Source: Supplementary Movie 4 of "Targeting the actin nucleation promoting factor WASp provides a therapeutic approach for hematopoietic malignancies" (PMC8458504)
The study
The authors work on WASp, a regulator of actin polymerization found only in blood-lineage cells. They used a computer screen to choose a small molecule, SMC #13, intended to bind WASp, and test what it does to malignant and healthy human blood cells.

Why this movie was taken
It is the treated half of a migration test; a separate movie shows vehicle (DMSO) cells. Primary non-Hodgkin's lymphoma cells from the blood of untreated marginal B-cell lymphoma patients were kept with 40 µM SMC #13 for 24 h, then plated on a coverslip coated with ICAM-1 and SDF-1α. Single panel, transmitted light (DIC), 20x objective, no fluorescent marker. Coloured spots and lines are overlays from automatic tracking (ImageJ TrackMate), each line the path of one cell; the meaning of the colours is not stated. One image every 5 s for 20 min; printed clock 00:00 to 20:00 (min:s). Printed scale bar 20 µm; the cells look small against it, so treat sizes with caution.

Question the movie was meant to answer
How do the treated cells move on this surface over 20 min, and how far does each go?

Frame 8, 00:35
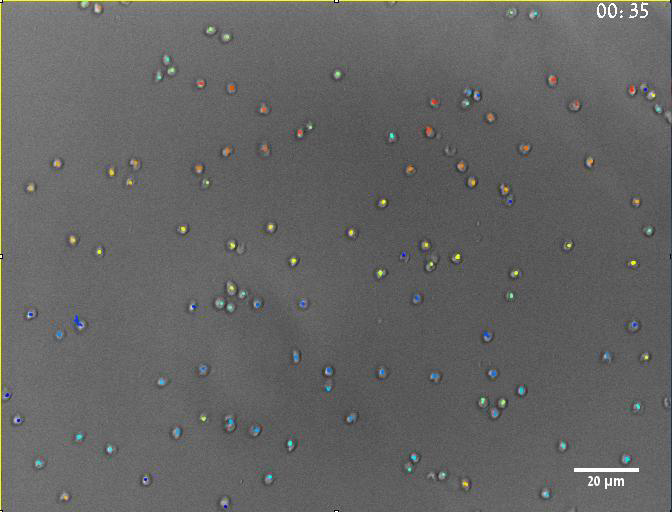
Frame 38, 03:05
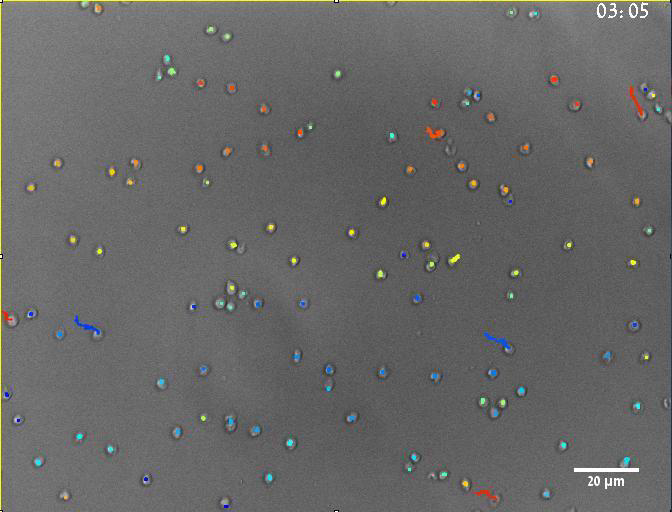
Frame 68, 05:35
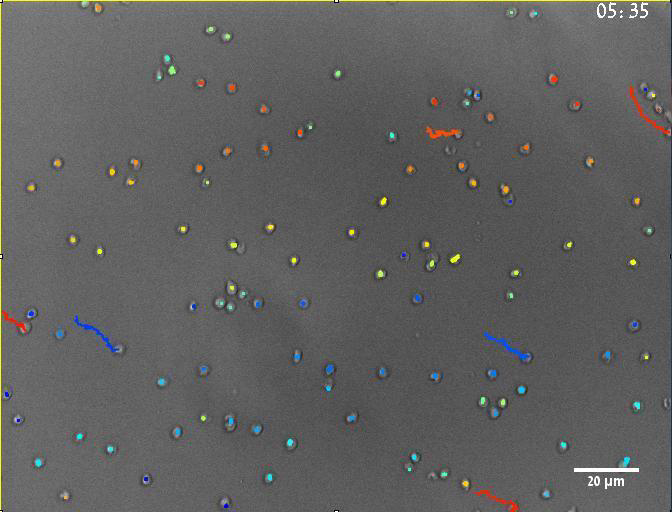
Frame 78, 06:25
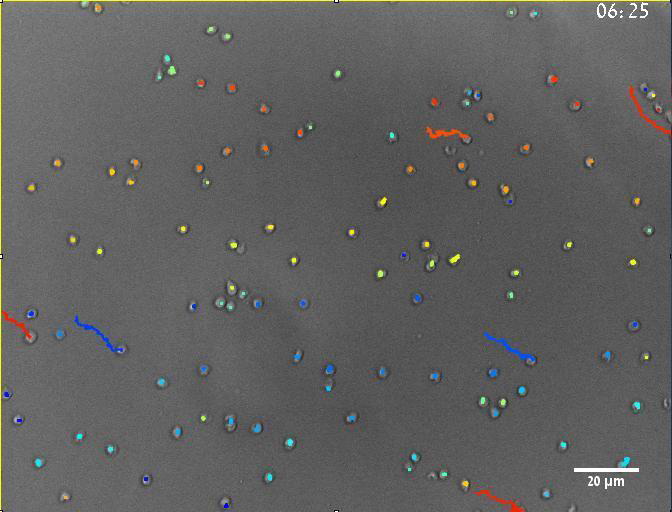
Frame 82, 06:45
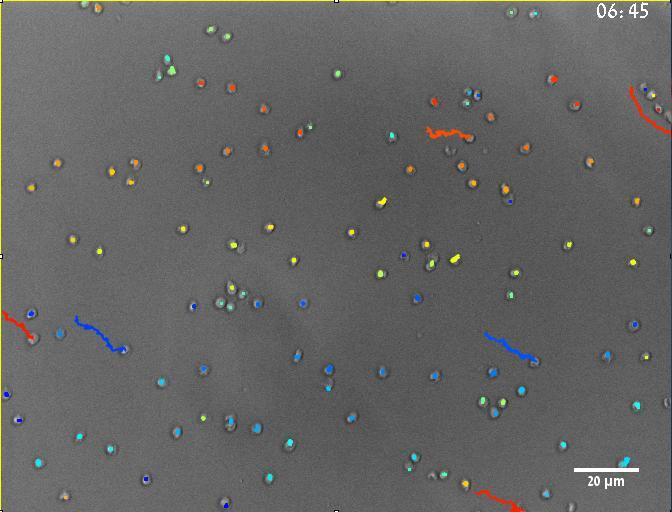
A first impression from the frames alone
Some 'still' residents shift along an axis across the shared drift. Seen: most residents leave dot-like tracks, but a few build elongated ones up to about one cell diameter long. The cell right of the central group does this mainly in the first three minutes. The one up and left of it changes from a round to a comma-shaped track between about 05:05 and 07:25. Their long axis runs upper right to lower left, across the heading of the travellers, and the displacement then stops. Inference: passive drift would not push cells this way, so these may be anchored but living cells with residual shape change or limited crawling. Alternatively the tracker hops between bright and shaded sides along the DIC shear axis.

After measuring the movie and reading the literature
Some 'stuck' lymphoma cells rock in place
In this movie 18 of 54 measurable cells that look stuck to the surface rock back and forth by a noticeable fraction of their own width; loose attachments plus random thermal jostling could explain it, but that cause was not tested.

What is not known comes first: no fixed, dead, flow-free or actin-labelled control exists for this movie, so why the cells move cannot be settled. That they move can.

Treated lymphoma cells here comprise a few travellers with a shared heading and many residents. The reader noticed that some residents leave elongated tracks across that heading. All three named cells do: 14, 10 and 12 px against a median of 6.5 px. Two tracks lie at 46 degrees, the shading axis of the image, so a tracker hopping between bright and dark sides was a serious rival. Matching the overlay-free first frame to later frames, with coloured pixels masked, shows the bodies themselves moving: the first by 5-7 px left and 3-4 px down, then mostly back; the second up, down-left and up again. The same masks imposed on six rigid cells create at most 1.4 px of false shift. The reader's 'then stops' is wrong for these two: a cumulative trail hides the return.

Of 54 measurable residents, 18 wobble and 30 are rigid. In vehicle lymphoma cells 12 of 16 wobble, so the drug is not required; CLL residents show 0 of 15. The healthy-cell movies were not comparable, and their few measured cells were not still.

Several results limit the reading. Body and trail axes agree within 15 degrees in only 7 of 13 elongated wobblers here and 1 of 11 in the vehicle movie. Mean-square displacement levels off clearly in two followed wobblers, but is still growing at 160 s in the two cells the reader named; one other cell wobbles almost equally in all directions. Directions here span 10-148 degrees. They favour the perpendicular to drift, but the optical axis fits nearly as well; only the vehicle movie separates the two modestly.

My best account is loosely attached cells jostled thermally, about 55%. Travellers diffuse sideways at roughly 0.03-0.04 um2/s, assuming 0.63 um per pixel, the order expected for a cell-sized sphere near a wall. A tether pulled taut by drift would leave sideways motion free, so motion across drift does not by itself imply activity. Slow crawling or shape change remains open, about 25%, especially for the named cells.

The passages read in the source paper, its Fig. 3d and supplements give net displacement only. The nearest paper opened, PMC5491521, established confined Brownian vibration on reversible tethers for bacteria. What remains is a new case of a known kind, with a practical caution: short elongated tracks need not be migration.

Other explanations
(1) Live limited crawling or shape change: about 25%, strongest for A and B. For: minute-long excursions, displacement still growing at 160 s, match scores fall so shape or shading changes. Against: motion returns; no protrusion resolved at this resolution; size lies within a thermal range. Not excluded. (2) Optical shift from bobbing or rolling in oblique light: about 12%. For: the shading axis of 44-46 deg matches A and B; 9 of 18 wobblers lie within 25 deg of it (5 expected by chance), 6 of 12 in Movie 3. Against: travellers' jitter is near-isotropic; axes in Movie 3 fit the drift perpendicular better (0.73 vs 0.51); J wobbles at 148 deg. Not cleanly separable. (3) Tracker hopping with a still body: about 5% for A and B. Against: masked raw bodies move. It or trail noise may still explain some small blobs, since axes agree in only 7 of 13. (4) Stage drift, mask bias or noise: about 3%; common shift <=0.5 px, mask control <=1.4 px. Wobblers just above 0.4 px are the most exposed.

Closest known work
PMC5491521 (opened, passages read): bacteria on glass show confined Brownian vibration explained by reversible multiple tethers, with amplitude falling as adhesion force rises. Same: a stuck body that still jitters, sublinear mean-square displacement. Differs: nanometres, seconds, mostly circular maps, adhesion force measured; here lymphoma cells, micrometres, minutes, often one axis, no force measured. What is left as new is only the case: residents in lymphoma migration movies. Abstracts only, not opened: PMC8230032 (leukocyte tethers), PMC3656870 (monocyte tethers), PMC10651737 and PMC6527389 (upstream T-cell crawling on ICAM-1).

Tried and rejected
Rejected as the main cause for A and B: tracker hop with still body, stage drift and overlay-mask bias. Not supported: synchronised flow pulses (no autocorrelation-corrected null run). Not rejected: optical shift along the DIC axis, crawling or shape change. Not testable: drug effect (one field each), healthy-cell comparison, live/dead or fixed-cell control. Failed run: a check gave no output and was replaced. Matcher validation: a known traveller was followed until it left the 7-px window, and three travellers were followed for all 241 frames by the sequential version. My earlier draft said displacement plateaus in the larger wobblers; checked against a check, that holds for E and J only, so it is withdrawn for A and B.

